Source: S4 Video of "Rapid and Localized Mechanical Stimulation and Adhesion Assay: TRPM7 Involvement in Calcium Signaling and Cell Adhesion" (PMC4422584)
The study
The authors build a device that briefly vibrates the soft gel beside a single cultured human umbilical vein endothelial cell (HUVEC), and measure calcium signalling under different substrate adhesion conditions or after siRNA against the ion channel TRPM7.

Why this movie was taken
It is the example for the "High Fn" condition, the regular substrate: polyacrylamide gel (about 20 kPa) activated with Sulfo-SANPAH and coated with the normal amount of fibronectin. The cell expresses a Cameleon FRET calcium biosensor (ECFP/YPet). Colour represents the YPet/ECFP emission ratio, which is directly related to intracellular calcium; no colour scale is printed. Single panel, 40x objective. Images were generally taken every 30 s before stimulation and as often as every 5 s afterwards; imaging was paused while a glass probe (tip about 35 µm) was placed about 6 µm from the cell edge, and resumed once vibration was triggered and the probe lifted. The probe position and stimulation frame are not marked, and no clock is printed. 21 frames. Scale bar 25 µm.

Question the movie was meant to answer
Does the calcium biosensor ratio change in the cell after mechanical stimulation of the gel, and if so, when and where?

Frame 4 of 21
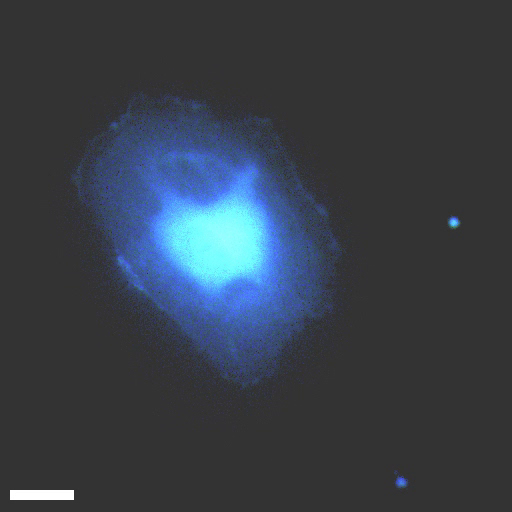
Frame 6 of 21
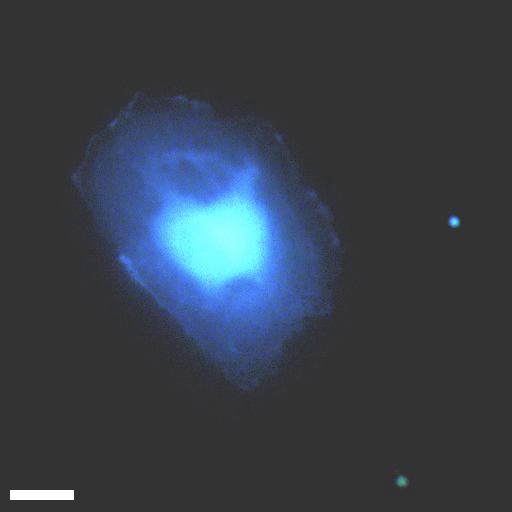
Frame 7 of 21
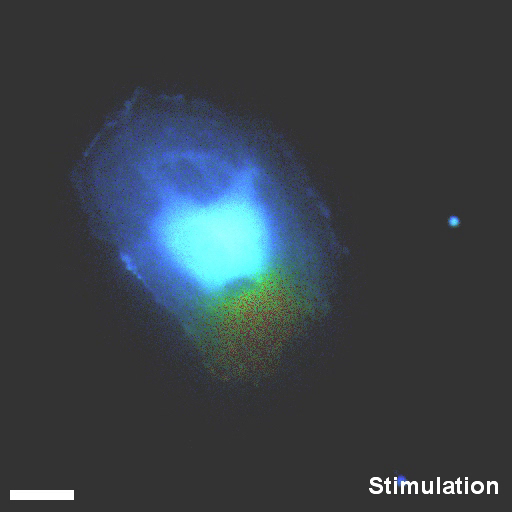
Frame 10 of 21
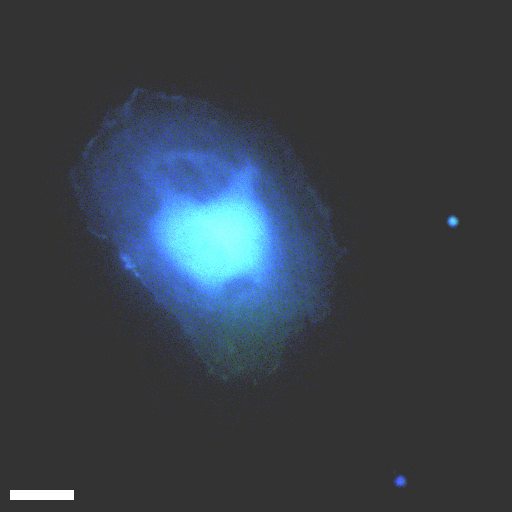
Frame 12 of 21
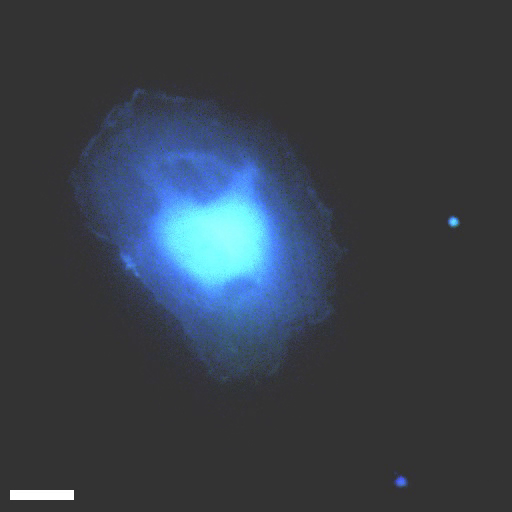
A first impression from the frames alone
Calcium spreads unevenly: the shoulder peaks after the lobe, the tip stays high longest, and the opposite half never joins. Seen: in frame 7 the highest Cameleon ratio fills the mid-lobe and falls off toward the flank carrying the fold. In frame 8 the high ratio reaches strongly into the shoulder and partly around that side of the thick centre. In frame 9 the remaining high ratio lies mainly toward the tip. The opposite end stays at rest. Known: buffers and pumps restrain calcium diffusion, while IP3-receptor release can regenerate a wave. Inference: a short local source is followed by damped spread that favours one flank, and tip clearance is slow. Unequal ER, mitochondrial or pump density, or a second weak source at the shoulder, could explain the asymmetry. The earlier device study found mostly whole-cell responses (PMC3203865, as cited in the notes), so this confinement deserves explanation.

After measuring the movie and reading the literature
Local calcium rise spreads a little, then fades
In this one cell, shaking the gel beside one edge makes calcium jump at that edge, reach the neighbouring sides a few seconds later and fade without reaching the far half; three of four other cells filmed show a similar lag with distance.

What is untested comes first: no drug, organelle marker or fast raw ratio exists for this movie, so the cause of the spread is inference. The one model test came out mixed.

What is seen in this one cell is a rise that starts at the edge facing the probe, reaches its neighbours seconds later and fades. The lobe is highest in frame 7 and the shoulder in frame 8 (hue 0.468 then 0.329; lower means more calcium). Fig 3 of the paper shows this same cell, with the probe directly below the lobe, and its curve supplies the clock: about 4-5 s from frame 7 to 8 and 15 s to frame 9. Colour follows that curve closely. The far half never rises; it shifts by 0.004 the other way, unexplained.

The shoulder is not special in its timing, because the fold flank also peaks in frame 8. The shoulder side does carry more calcium: measured from the probe it is higher already in frame 7 (2.03 v 0.43 ratio units at 65-75 um), and it gains more in absolute terms 30-50 um from the response centre. Relative gains are equal on both sides to 40 um, but that result changes if the centre is moved by 10 pixels. So the asymmetry in level is real, while faster spread to one side is not shown. The tip clears last by a small margin, 14.6 s against 13.0 s for the mid-lobe.

The lag with distance appears in three of four other cell movies: clear in S5 and S7, weak in S8. The cell without fibronectin barely responds. A silent far half holds in two of four responding cells; S7 and S8 show a faint late rise there.

Damped spread from a local rise is the best account, at about 65%. Gel strain mostly ends within about 40 ms, so the seconds-long change belongs to the cell. Diffusion from frame 7 fits better than no change but underpredicts every flank (shoulder 2.73 v 3.82). The clipped display, continued influx or brief store release could each fill that gap.

The authors report a rise near the probe that weakens with distance, but not the delay. Their 2011 paper already found local responses, with little or no distal signal, in 20% of untreated cells and in most cells after store or PLC inhibition. Confinement is therefore a known class, and spread with slowing and removal is known after laser wounds. What is left is a modest timing detail in one cell.

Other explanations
1. Short-range ER release or regenerative boost that dies out, about 35% as a contributor. For: all flanks rise more than the passive model. Against: steep fall with distance in frame 7 (0.397, 0.271, 0.106, 0.023 per 10 um). Untested.
2. Continued influx until about frame 8 (open channels or small wound), about 25% as a contributor. For: summed excess rises 13% from 7 to 8. Against: an added source barely helps (0.1501 v 0.1510). Untested.
3. Uneven source, thickness, ER or pumps favouring the shoulder side, about 25%. For: right side higher about the probe in frame 7, and larger absolute gain at 30-50 um. Against: equal relative gain to 40 um about the response centre, though this depends on the centre chosen. An off-axis or uneven first source is enough; a second late source is about 10%.
4. Display artefact, about 5%: hue follows the plotted ratio and pre-stimulus frames are flat, but clipping hides the lobe peak and centre.

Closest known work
PMC3203865, opened: same group, HUVEC, Cameleon, vibrated gel. Untreated cells: 80% global, 20% local, local meaning little or no distal response; thapsigargin, U73122 and ML-7 give mostly local responses. Same: this local class. Differs: lateral, deeper probe; flank timing not seen in the passages read.
PMC7895973, opened: laser wounds in MCF7 cells; calcium spreads from the site, slows and is removed, modelled by diffusion and pumping. Same form; different cell and stimulus.
Left as new: only the delay to both flanks and the slightly slower tip in this cell.
PMC4337650, PMC3531288 and PMC4168753 seen in search results, not opened.

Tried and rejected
Earlier diffusion fits preferred 1-2 um2/s, and in a check were no better than no change (0.305 v 0.288). I set them aside because retracted tip pixels and the clipped core acted as sinks; a check repeats the fit on a common mask. My first-draft claim that equal left-right gains rule out a flank preference was too strong and is withdrawn after a check. Bead-drift check failed (NaN), so drift is unmeasured; the cell tip visibly retracts.

